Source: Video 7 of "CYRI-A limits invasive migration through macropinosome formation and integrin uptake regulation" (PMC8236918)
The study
The authors ask what CYRI-A, a little-studied relative of the RAC1-binding protein CYRI-B, does in mammalian cells. They film tagged CYRI-A in live cells with markers for actin, RAC1 and steps of macropinocytosis (bulk uptake of fluid through membrane ruffles and cups).

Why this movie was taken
To compare CYRI-A with RAC1 and test its RAC1-binding site. Four clips play in turn, all of live HEK293T cells expressing tagged proteins. Clip 1: CYRI-A (cyan), total wild-type RAC1 (magenta). Clip 2: CYRI-A (cyan), PBD, a Pak-domain probe for active RAC1 (magenta). Clip 3: wild-type CYRI-A in both colours, as control. Clip 4: wild-type CYRI-A (cyan), RRDD mutant CYRI-A, defective in RAC1 binding (magenta). Colours are assigned for display. Clips 1 and 4 show cyan, magenta and merge, left to right; clips 2 and 3 are probably the same. Arrowheads in clips 1 and 2 mark vesicles. Airyscan confocal, 9 s per frame, played at 10 frames/s; no clock seen. Scale bar 5 µm (clips 1 and 4).

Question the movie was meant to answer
Where and when does each signal appear or fade in each clip, and do the two colours share the same places and times?

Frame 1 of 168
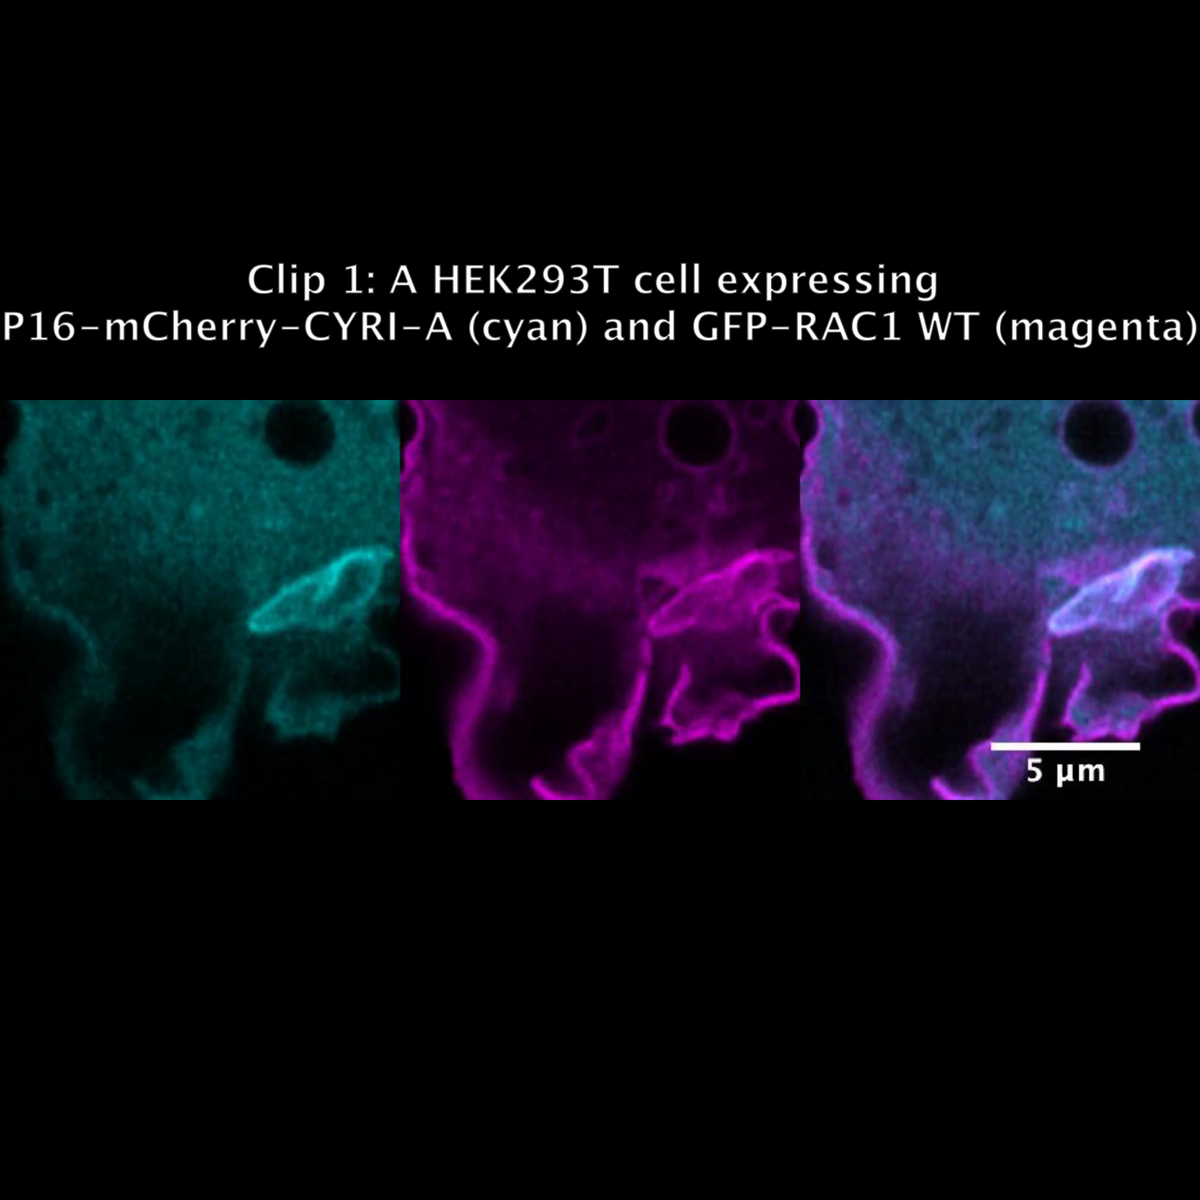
This HEK293T cell is probably drinking by macropinocytosis, with its edge thrown into ruffles and folds that can close around fluid. In general, GTP-loaded RAC1 on the plasma membrane activates the Scar/WAVE complex, which turns on Arp2/3 and drives branched actin to push such folds outward. For a cup to seal and mature, that signal must then be switched off. CYRI-B binds active RAC1 and opposes Scar/WAVE; whether CYRI-A works similarly, and when it arrives, is what these clips probe, with the RRDD mutant testing its RAC1-binding site.

At the start, CYRI-A is selective while RAC1 is widespread. RAC1 lines nearly the whole plasma membrane and the ruffled projections, as expected for a lipid-anchored GTPase. CYRI-A is largely diffuse in the cytosol and faint along most of that edge, yet strongly enriched on one elongated, folded compartment a few micrometres long near the ruffles, where RAC1 is present too. This is probably a forming or newly internalised macropinosome, though one optical section cannot show whether it has sealed. A large round vacuole deeper in the cell carries a thin RAC1 rim but no clear CYRI-A, so RAC1 presence alone does not recruit CYRI-A. GFP-RAC1 reports total protein, not its active fraction.

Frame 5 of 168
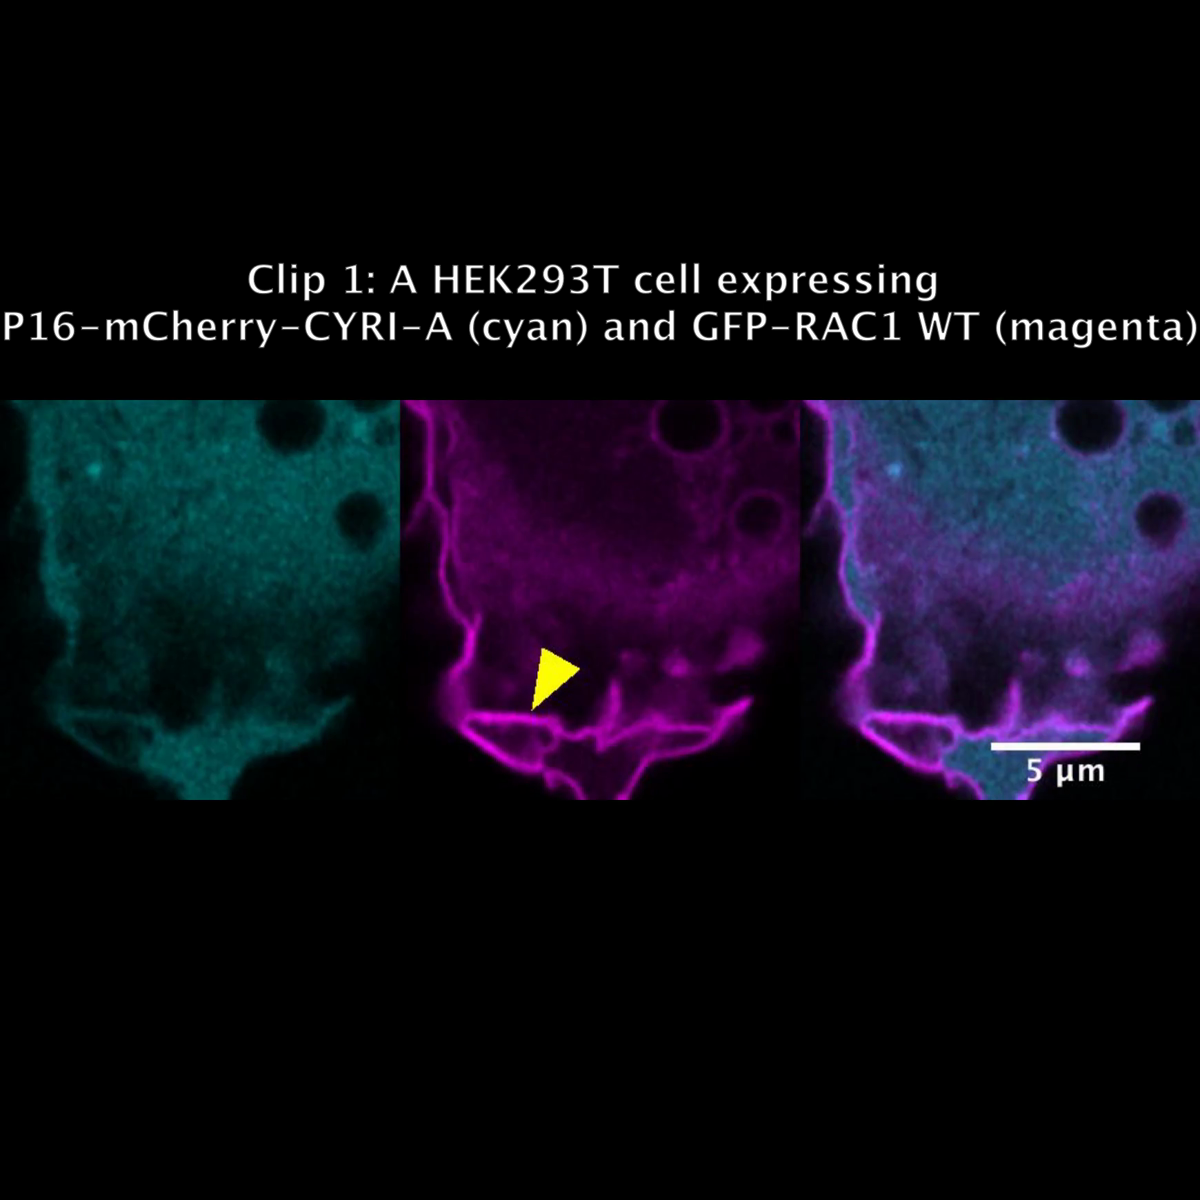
The cell is finishing one uptake structure while building another, and the two carry different amounts of CYRI-A. On the folded compartment, RAC1 blurs and weakens over the first 18 s while CYRI-A still outlines it; the compartment narrows, and by 27 s its CYRI-A signal is gone. A round vacuole with a thin RAC1 rim and no CYRI-A enrichment then appears near its inner end. The compartment may have rounded up and shed CYRI-A, but it may instead have left the optical section and the vacuole entered it.

At the protruding edge, ruffle membranes have come together by 18 s around the arrowed, wedge-shaped pocket, which stays angular through 36 s. RAC1 lines it strongly, CYRI-A only faintly. RAC1 is thus already there before any marked CYRI-A enrichment, consistent with the ruffle's membrane bringing RAC1 along and CYRI-A needing a further cue, perhaps RAC1 activation or a change in membrane lipids. Whether the pocket is sealed in three dimensions remains unclear.

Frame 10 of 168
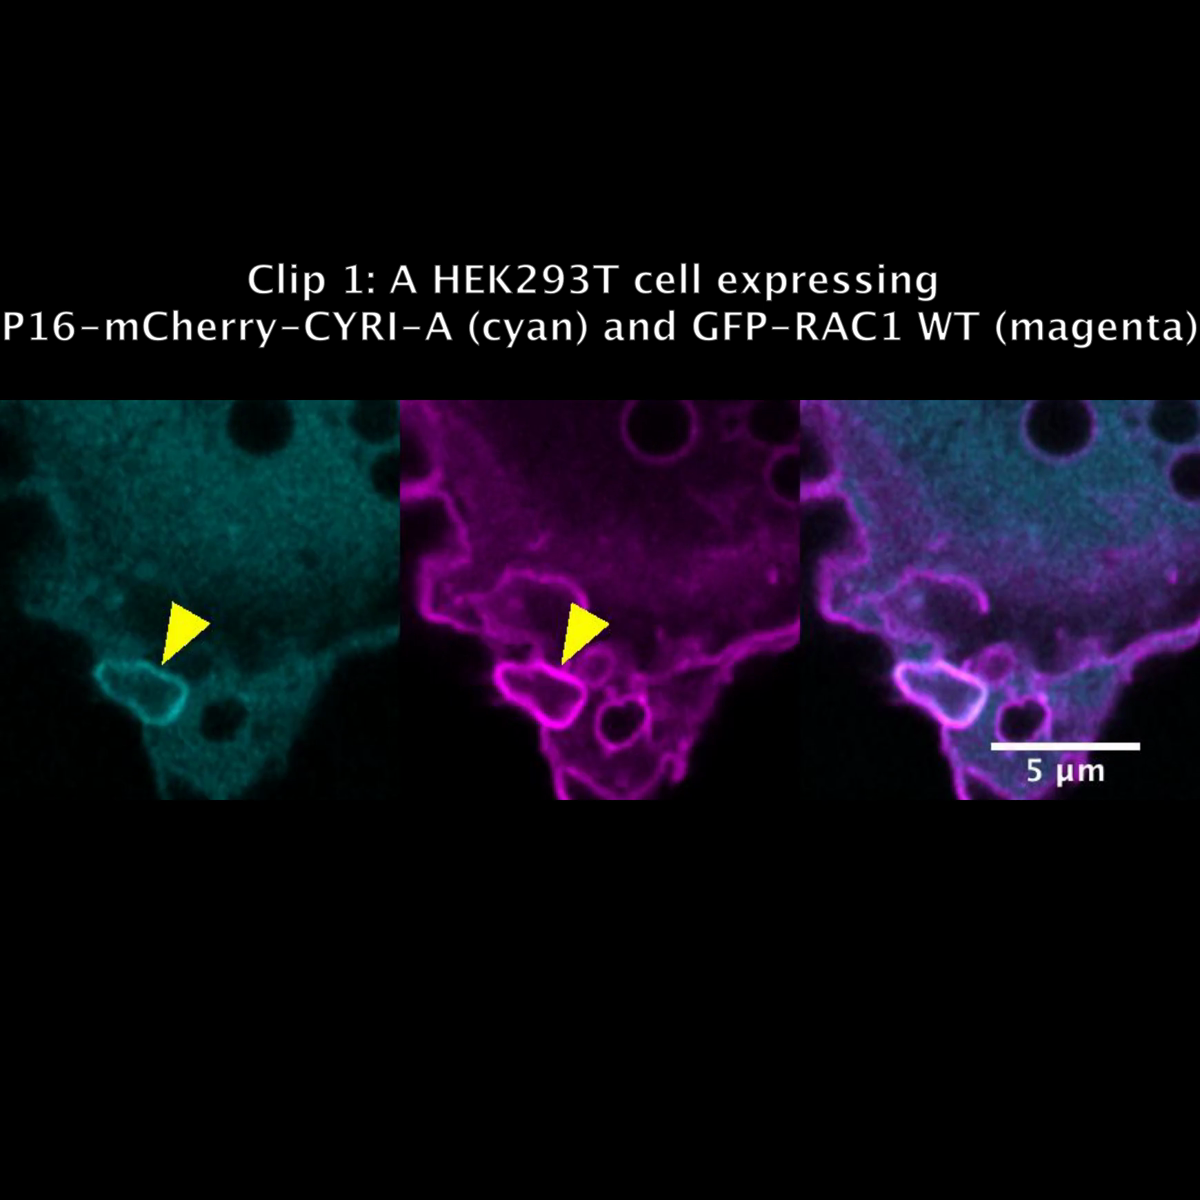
The arrowed pocket now recruits CYRI-A abruptly, well after RAC1 has lined it. The pocket shortens and its corners round off, which fits sealing into a macropinosome, while CYRI-A stays no brighter than cytosol on its rim through 72 s. By 81 s CYRI-A outlines the whole rim at nearly twice the cytosolic level, so loading starts within one 9 s interval, roughly a minute after RAC1 was first seen there. RAC1 remains strong, so a focus shift is unlikely to explain the jump, and CYRI-A joins RAC1 rather than replacing it. The trigger is probably a switch in membrane state, such as closure, a lipid change or a rise in active RAC1, which this total-RAC1 probe cannot distinguish.

Neighbouring membranes repeat the earlier step: a RAC1-rich ruffle curls into a ring by 54 s, another RAC1-lined vesicle appears from 63 s, and a long fold extends by 81 s. None has yet gained comparable CYRI-A, so recruitment is timed separately for each compartment.

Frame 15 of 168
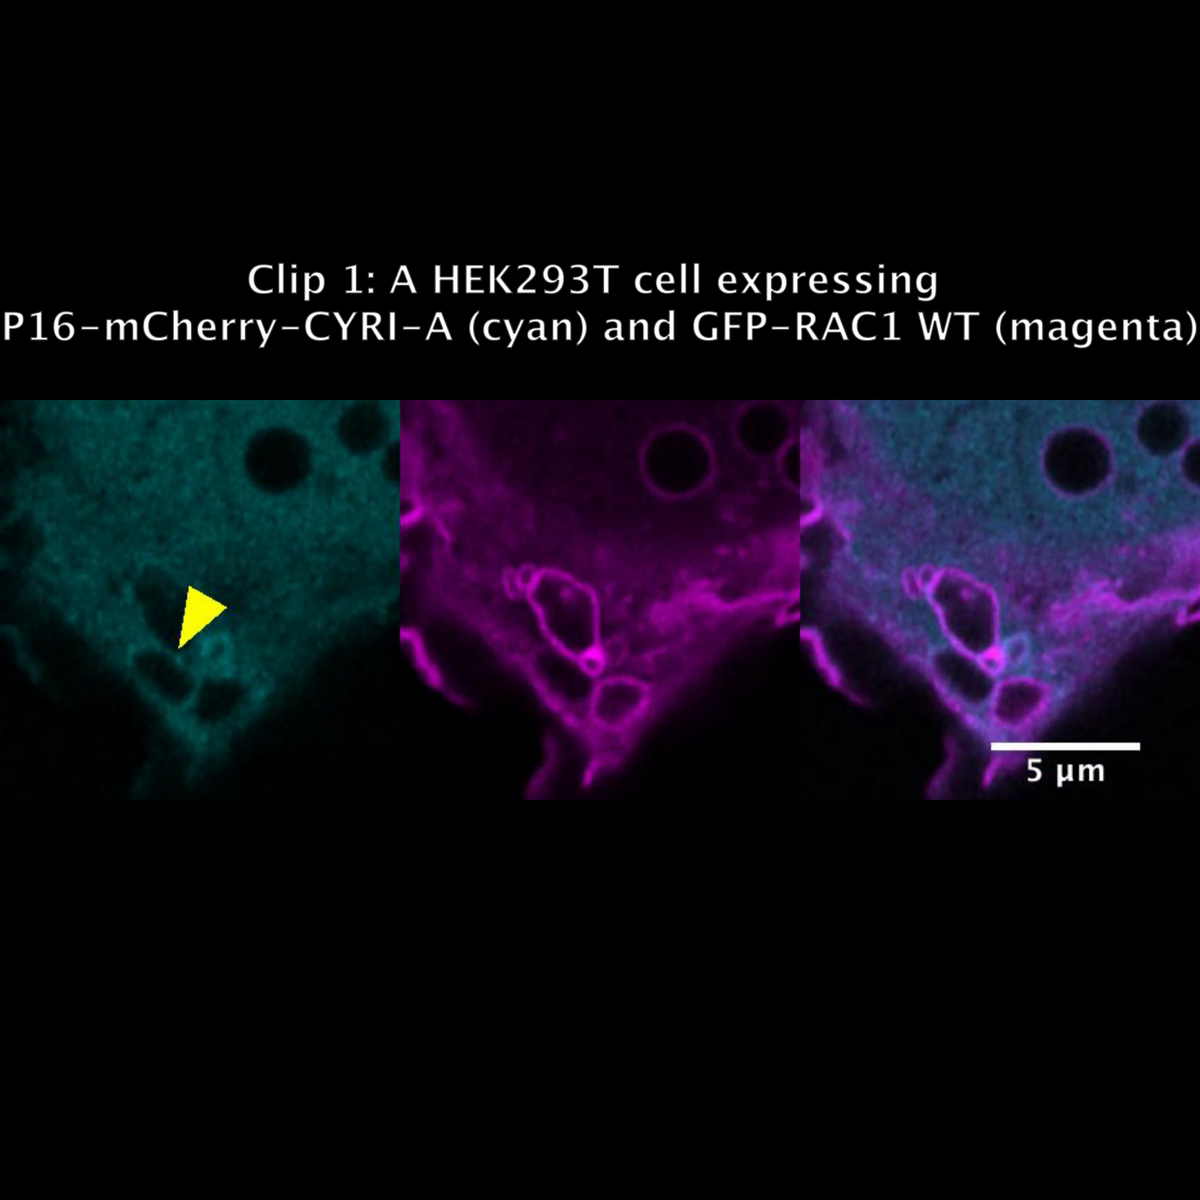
The newly loaded macropinosome now loses RAC1 first and CYRI-A second. CYRI-A goes on rising on its rim to a peak of a little over twice the cytosolic level near 99 s, while RAC1 thins from 90 s onward, so the membrane shifts from RAC1-rich to CYRI-A-dominated. CYRI-A then fades from 108 s and is only a trace by 126 s, a bright phase of roughly 40 s. Its decline trails that of RAC1 by something like 20 s, or two frames, so the phase in which both are strong is brief. The compartment's lumen stays in view and neighbouring membranes keep strong RAC1, so focus drift or bleaching is unlikely to explain the loss. This order fits CYRI-A helping to end RAC1 signalling, but does not prove it caused RAC1 to leave.

Alongside, the long fold curls round into a ring that looks closed by 117–126 s, rich in RAC1 but still without clear CYRI-A enrichment. A much smaller vesicle beside it carries CYRI-A by 126 s, so recruitment is still timed separately for each compartment.

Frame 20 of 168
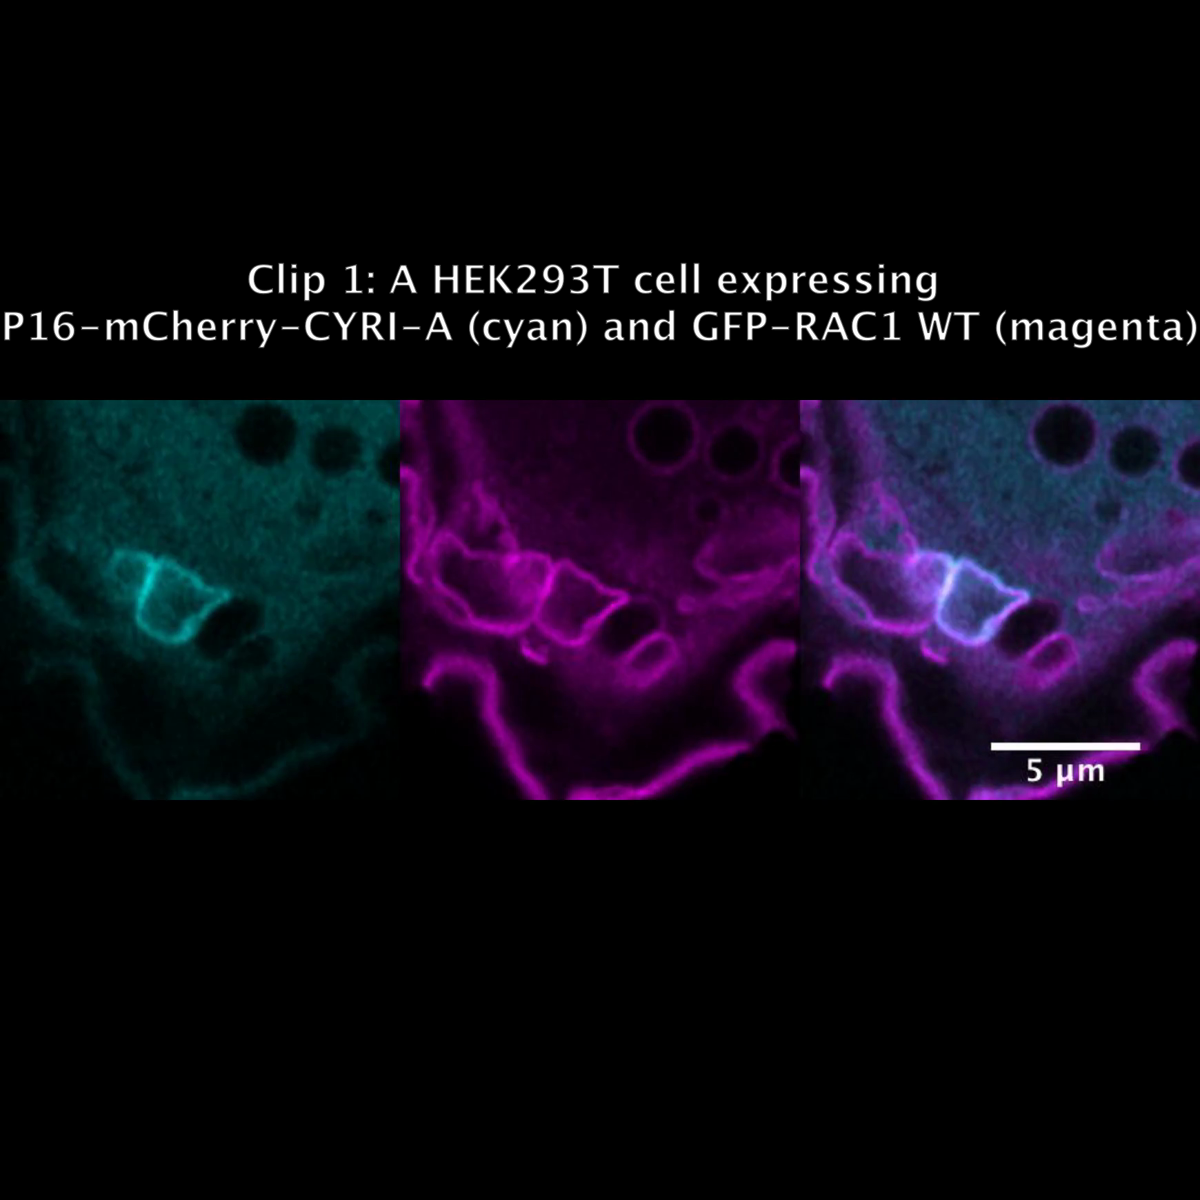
The RAC1-rich ring beside the earlier macropinosome now recruits CYRI-A, repeating the order of RAC1 first, CYRI-A later. Its outline buckles into lobes by 144 s with CYRI-A still at background. CYRI-A then rises faintly at 153 s, clearly at 162 s and strongly at 171 s, so it loads over about 20–30 s, more slowly than the first. RAC1 persists throughout, so this is again the overlap phase.

I said this ring looked closed by 117–126 s; its wall shows a gap at 153–162 s and is continuous only at 171 s. CYRI-A recruitment may therefore begin before sealing and peak around it, though a gap in one section could also be membrane tilting out of plane.

CYRI-A also marks a small adjoining lobe, but the large pocket beyond, newly enclosed by a ruffle and lined with RAC1, has little. The older macropinosome probably persists as the dark, RAC1-poor oval alongside, while a RAC1-rimmed neighbour still lacks CYRI-A.

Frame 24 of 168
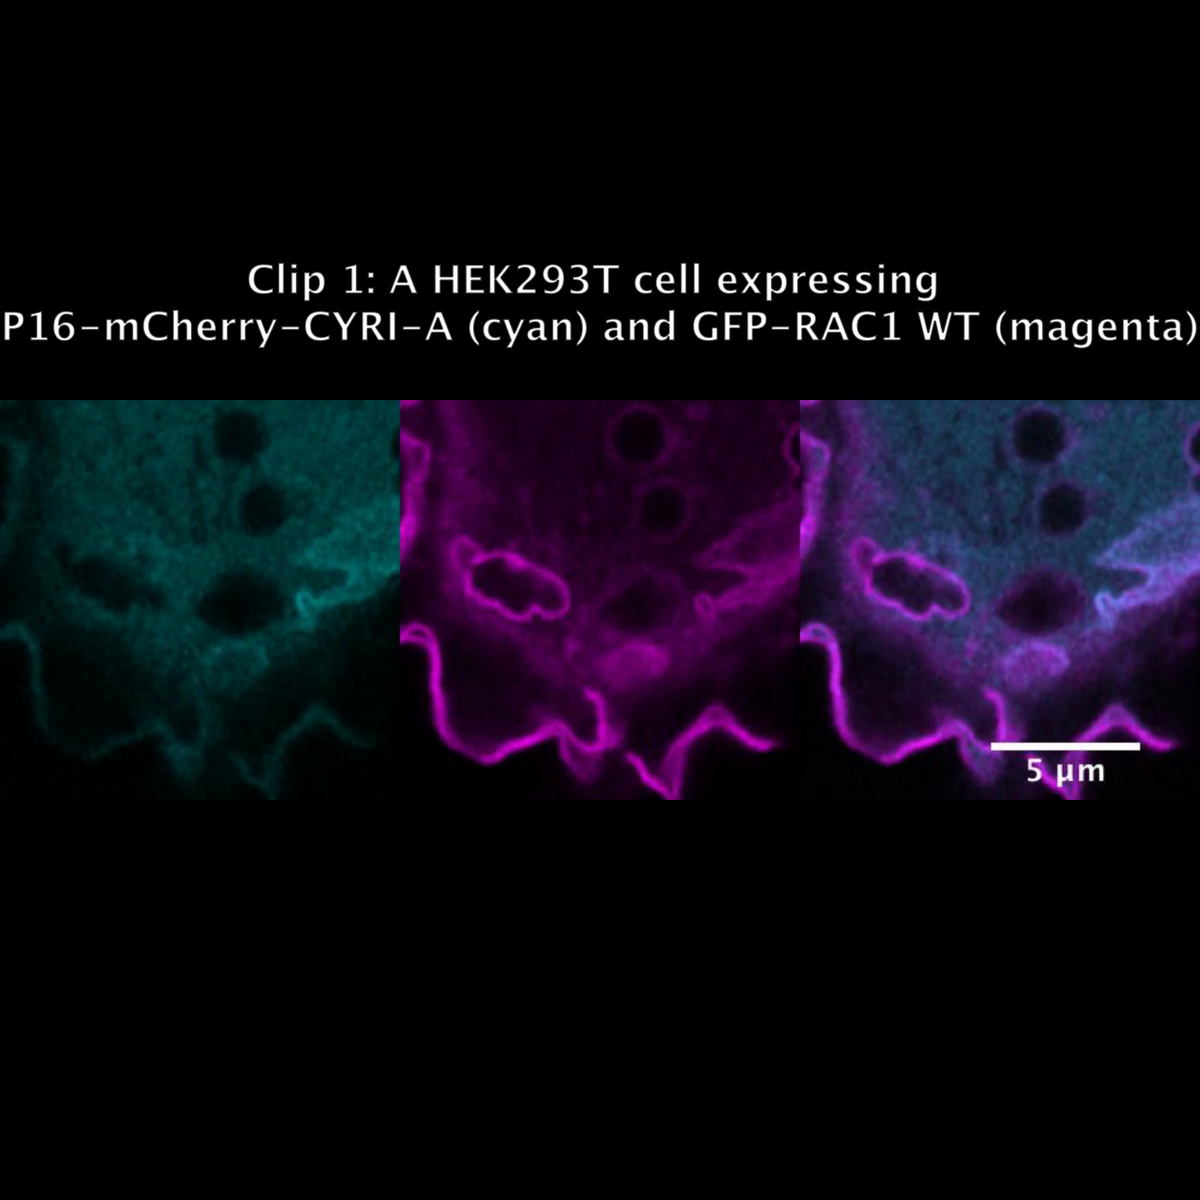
The second macropinosome repeats the exit order, RAC1 first and CYRI-A second, then appears to fuse with its older neighbour. At 180 s its rim has lost about a third of its RAC1 while CYRI-A is at its strongest; by 189 s it has rounded, CYRI-A is fading, and its lumen seems to open into the older, RAC1-poor oval. A faint CYRI-A outline then runs around both halves of the hourglass, although the older half had none before, as expected if their membranes have joined and mix. The neck widens at 198 s and a single oval remains at 207 s, as expected if fused membrane relaxes once its actin coat is gone (actin is not labelled here). Fusion coincides with CYRI-A loss, which fits maturation but does not show that one causes the other.

CYRI-A briefly brightens the adjoining lobe, shrinks to a crescent by 198 s and is gone at 207 s; a faint CYRI-A thread leaving it at 198 s may be a tubule removing membrane. The large pocket contracts into a lobed, RAC1-rich compartment still without clear CYRI-A. On the opposite side, CYRI-A now joins RAC1 on another fold, clearly from 198 s.

